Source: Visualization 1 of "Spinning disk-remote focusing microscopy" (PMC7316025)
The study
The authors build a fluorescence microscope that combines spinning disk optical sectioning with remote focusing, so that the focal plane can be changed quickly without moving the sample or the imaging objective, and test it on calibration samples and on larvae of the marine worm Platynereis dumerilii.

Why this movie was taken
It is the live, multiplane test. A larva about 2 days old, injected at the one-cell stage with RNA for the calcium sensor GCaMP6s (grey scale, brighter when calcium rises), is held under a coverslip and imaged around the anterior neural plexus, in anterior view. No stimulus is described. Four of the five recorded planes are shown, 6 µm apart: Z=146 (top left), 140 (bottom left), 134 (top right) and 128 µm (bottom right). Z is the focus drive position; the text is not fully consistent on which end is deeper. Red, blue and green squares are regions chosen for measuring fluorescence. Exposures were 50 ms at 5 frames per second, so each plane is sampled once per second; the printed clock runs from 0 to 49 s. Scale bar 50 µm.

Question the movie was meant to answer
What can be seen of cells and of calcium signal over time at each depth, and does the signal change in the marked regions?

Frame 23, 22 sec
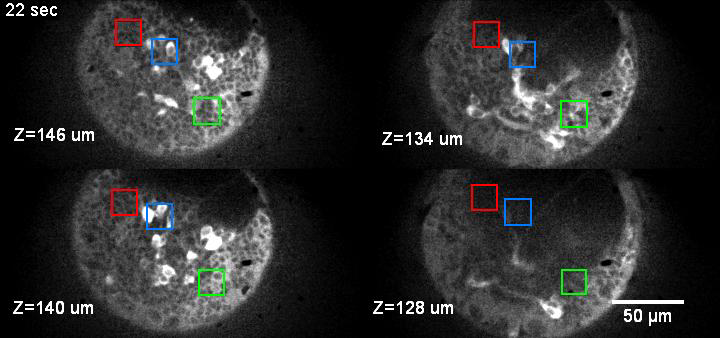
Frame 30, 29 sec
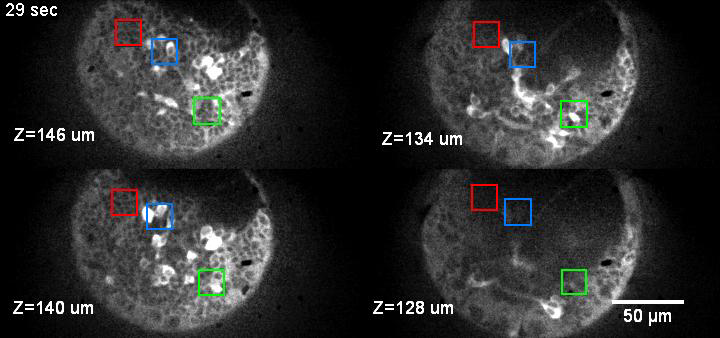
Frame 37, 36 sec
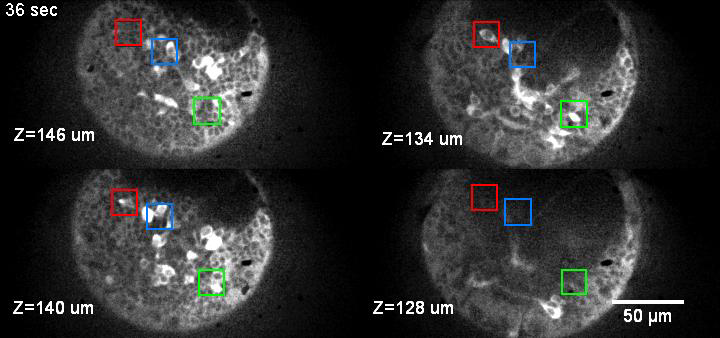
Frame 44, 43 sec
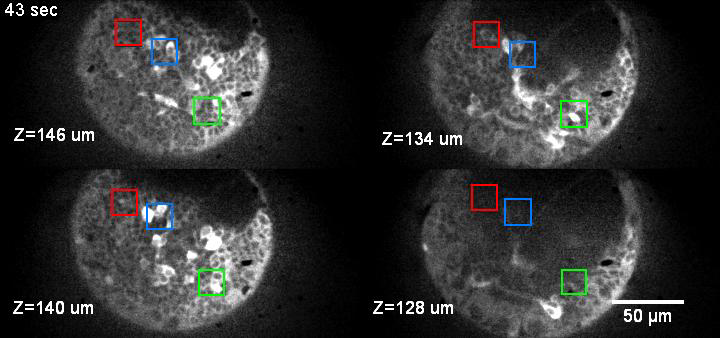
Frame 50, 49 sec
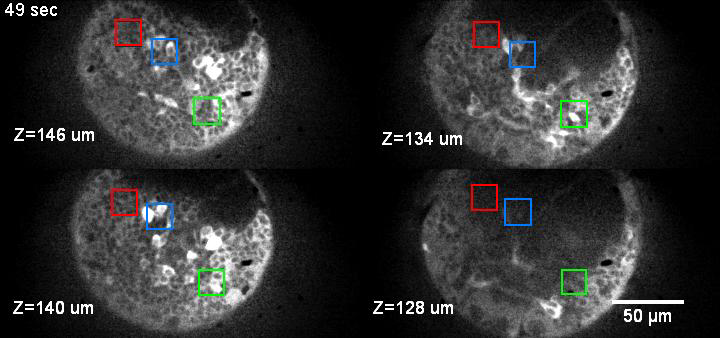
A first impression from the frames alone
Green-region cell switches in steps to a calcium plateau lasting over 20 s with no visible decay. Seen: a small step at about 23 s, a jump between 26 and 27 s, then a compact bright soma to the end at both depths, while the outline and neighbours stay still. Other active cells in this larva fall within seconds of peaking. Inference: the cell may be bistable or tonically firing (a plateau potential, neurosecretory-type sustained entry), or releasing stores. Damage-related calcium overload is another possibility. Saturation may hide a slow decline or oscillation.

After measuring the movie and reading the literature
Worm brain cell stays lit, then perhaps fades
One cell in one young marine worm brightened twice during a 50-frame recording, the second time staying bright for about 19 frames before appearing to dim, which looks more like a long bout of activity than a permanent switch, although its cause was not tested.

What cannot be tested comes first. This is one cell, in one larva, in the paper's only live movie. There is no reference channel, voltage record, drug, viability dye or cell identity, so nothing here decides why the cell stayed bright.

What is seen is real. Between frames 26 and 29 a compact body in the green box brightens at three of four depths, with nearby drift under a tenth of a pixel. In unclipped pixels it then holds level for frames 29-47.

Two parts of the first reading change. The cell had already brightened at frames 3-5, as the larva settled after a shift, and relaxed part of the way. And the plateau probably starts to end: in all three planes the signal falls over the last two or three frames, under every mask and background choice tried, while only about 1% of comparison patches fall as far. This rests on very few samples. One check went against simple decay: the final step is faster than the 5-8.5 frame decay would allow even with no calcium drive, so noise or a small optical change may contribute.

The cell is also less exceptional than first written. Of 13 sites with a clear step and enough follow-up, 10 fall below half within 2-8 frames, but three last 17 or more, including this cell. The other two are weak or heavily clipped, and one lies near this cell and rises at about the same frame.

The best reading, at about 60%, is a bout of maintained activity. A single brief pulse with the red or blue cells' decay (about 6.5-7 frames) would not hold for 19 frames. A saturated sensor after one very large pulse would, and is not excluded. An intrinsic plateau potential is possible and untested. A permanent latch or damage is disfavoured, not ruled out. The first reader's bistable, tonic and store-release ideas therefore stay undecided.

The source paper plots this trace in Fig. 7b as a sustained 10-15% rise and calls it normal spontaneous activity, without discussing its shape. Its time axis (10 s) conflicts with 50 volumes at one per second, so "over 20 s" depends on the movie clock. Figs 5, 6 and 8 add nothing about this event, and the other movies show fixed larvae.

Spontaneous rhythmic activity in identified neurons at this age is already published, with a median cycle of 71 s for one neuron. What is left is a closer description of one plotted trace. Low interest.

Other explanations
1. One very large calcium pulse holding the sensor near saturation: not excluded, since sensor saturation flattens all planes. About 15%.
2. Intrinsic plateau potential, bistability or neurosecretory-type entry: same shape; origin untested. The probable fall and earlier relaxing event argue against a permanent latch, not against a self-ending plateau. About 12%.
3. Damage or calcium overload: the earlier event and probable fall argue against; the surrounding ramp and no viability marker leave it open. About 6%.
4. Focus or optical change making the final fall (not the plateau): the last step is too fast for sensor decay, which favours some contribution; against, only about 1% of placebo patches fall as far, and three planes agree. If true, the plateau simply has no seen end. About 5%.
5. Display clipping alone: rejected by unclipped pixels and Z=128. About 1%.
6. Movement making the jump: rejected by registration. About 1%.
Trigger (separate question): imaging light or the initial shift are possible and untested; blue light affects some cells in this larva.

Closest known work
PMC7316025 (source, opened): same cell and trace plotted; what is added here is the earlier event, the unclipped measurement and the probable final fall.
PMC5531833 (nearest other paper, opened in part): 2-day larvae, same GCaMP6s RNA method; spontaneous rhythmic activity of identified neurons, MC median cycle 71 s in 96 larvae, Ser-h1 and cMN-ATO in opposite phase. Same kind of spontaneous activity; differs in identified cells and many animals. Single-event durations were not compared, and this cell was not matched to any named cell.
PMC5747525 (opened in part): rhythmic activation of RGWamide neurosecretory-centre cells after D-achatin.
PMC6019069 (opened in part): long calcium responses of photoreceptors and partner cells to local violet or blue light; a deliberate stimulus, unlike here.
PMC6223215 (opened in part): 1 Hz multiplane head GCaMP6s imaging in older juveniles with chemical stimuli.
PMC10584369 (search result only, not opened).
Left as new: nothing beyond a closer description of one plotted trace.

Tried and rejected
Motion as the cause of the jump: rejected. Clipping as the sole cause of the flat top: rejected. Field dimming as the cause of the final fall: not supported, panel medians rose 0.9-1.9 levels, and placebo patches rarely fall as much. The claim that the green cell is the only one to hold: dropped, because 3 of 13 followable sites last 17 or more frames, although two of them are poor. A candidate near (159,96): noisy and near clipping; drops below half in 4 frames in the recount. Many long holds starting at frames 5-8 lie on the right rim and follow the early shift and rising brightness, so they were left out of the count and cannot be read as activity. Simple decay with zero drive for the last frame: came out against, the drop is too fast. Repeat in other movies: impossible, fixed samples.

